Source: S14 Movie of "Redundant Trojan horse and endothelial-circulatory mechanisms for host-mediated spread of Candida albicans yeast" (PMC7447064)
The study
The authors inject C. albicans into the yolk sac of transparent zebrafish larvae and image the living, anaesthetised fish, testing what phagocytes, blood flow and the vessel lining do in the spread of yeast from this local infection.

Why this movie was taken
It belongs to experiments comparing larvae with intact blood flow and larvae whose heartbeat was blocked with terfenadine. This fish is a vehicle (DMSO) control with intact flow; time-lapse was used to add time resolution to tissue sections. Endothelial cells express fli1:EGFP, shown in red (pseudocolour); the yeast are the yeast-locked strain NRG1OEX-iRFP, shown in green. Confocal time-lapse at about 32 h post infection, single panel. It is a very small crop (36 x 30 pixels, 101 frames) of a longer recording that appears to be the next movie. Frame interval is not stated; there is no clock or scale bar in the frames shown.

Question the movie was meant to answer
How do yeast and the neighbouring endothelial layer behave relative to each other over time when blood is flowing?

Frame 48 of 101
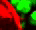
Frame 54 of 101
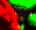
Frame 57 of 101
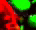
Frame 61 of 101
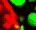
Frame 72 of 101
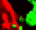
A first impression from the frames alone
One yeast-sized signal goes from the outer face of the endothelium, through the fli1:EGFP band, to its far side while its neighbour stays outside. Seen: a small yeast signal at the wall gains a shoulder within the fli1:EGFP band (frames 52-57), separates from the outer yeast (58-61), overlaps strongly with fli1:EGFP (61-69), and lies on the far side of a thin endothelial line by 72-76. The lining beside it holds its place. Known: NRG1OEX cells are held as yeast and lack the efficient hyphal route into host cells. Inference: endothelial uptake and transcytosis, or carriage through the wall by an unlabelled phagocyte, would fit. Sliding over or under the wall is not excluded.

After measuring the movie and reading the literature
Yeast seen crossing vessel lining: already reported
In one fish a yeast-sized spot passes, in the two-dimensional picture, from the yolk side of the vessel lining to its vessel side while a neighbour stays behind, but the authors already show this event, and the movie cannot prove that the yeast went through the wall rather than over or under it.

The test that matters, an orthogonal view through the z-stack, cannot be run on this movie. What follows concerns one track in one fish.

The vein wall beside the infected yolk appears as a red line. Around frame 50 one yeast signal on its yolk side has two peaks. The inner peak moves from column 20 to 14 by frame 71, never by more than 2 px per frame, overlapping strong fli1 signal on the way; the outer peak stays outside. A red line still lies between them afterwards. S15 is the same recording and shows the same fork, so it confirms the event but does not replicate it. The S15 clock gives about 78 s per frame, so crossing takes about 26 minutes. The step is about one yeast width, 5-6 um.

The image-plane observation is therefore confirmed, with one correction: the lining does not simply hold its place. Its inner red area grew fivefold between frames 50 and 55. I first read this as a possible sign of uptake, and tested it. Across 18 rows of the wall in S15, 46 of 64 row-level widenings had no strong yeast signal at the wall, as did 5 of 6 on the crossing row, and yeast-free rows 66-80 px away widened in the same period. That fits folding or tilting of the vein at least as well. Neither does yellow overlap prove entry: at a second site a large packet overlaps the fli1 band for about 40 frames without being seen to cross.

I put real passage into or through the layer at about 45%, sliding over or under the sheet at about 40%, another yeast coming into focus at about 10% and artefact at about 5%. Route and cause are untested.

The paper already reports the event. Fig 5G uses frames of this movie. The text says they demonstrate movement of yeast through the endothelial layer, that the barrier appears intact afterwards, and that micropinocytosis and paracellular invasion could not be told apart. S2 and S10 Figs do not show it. Related work covers Cryptococcus crossing zebrafish brain endothelium and endothelial uptake of C. albicans in vitro.

What remains beyond print is a measured track and two cautions: the wall changes shape widely at that time, and colour overlap occurs without crossing. Already published, one event, scored low.

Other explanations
1) The yeast slides over or under a fold or tilt of the sheet-like vein wall, seen in projection (about 40%). For: red cell bodies lie left of the line, so it may be only the sheet's profile; wall widening in the same period at yeast-free rows 66-80 px away fits a fold or tilt; packet overlap with fli1 without crossing; no clearance for about 40 min where flow is expected. Against: the wall edge moves only 1-2 px during the crossing, and the authors call it passage. 2) A different yeast comes into focus (about 10%). For: uneven brightness and a more than twofold rise. Against: no jump over 2 px, and the fork is continuous in both movies. 3) Drift, crop or chroma artefact (about 5%). Against: registration 0.2 px or less, same fork in S15, spot larger than one 2x2 chroma block. A separating bud or daughter is compatible with any of these and is not testable here.

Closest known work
PMC7447064 (source; opened): the same event, fish and interpretation; nothing of substance is left as new beyond a measured track and cautions about it. PMC10100726 (opened, passages): Cryptococcus crossing zebrafish brain endothelium by several routes; same model and question, other fungus, blood-to-tissue direction. PMC3188548 (opened, passages): its introduction says C. albicans yeast and hyphae can invade brain endothelial cells in vitro by inducing endocytosis; no live tissue-to-blood crossing in those passages. PMC4277486 (opened, passages): endothelium extending over cancer cells in 9 of 17 extravasations in zebrafish; only a loose analogue.

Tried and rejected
Drift, crop and chroma bleed as cause: rejected. Wall widening as an uptake sign: proposed in my first draft, weakened by the base-rate test and dropped. Second green-inside-wall site as a repeat: rejected, a packet overlapping the band. First template matching gave wrong S15 locations because of the grey background; fixed by subtracting blue. Following the spot past S15 frame 305 failed: lost near the clock text and field edge. Slice or projection: not settled by S14/S15 agreement.

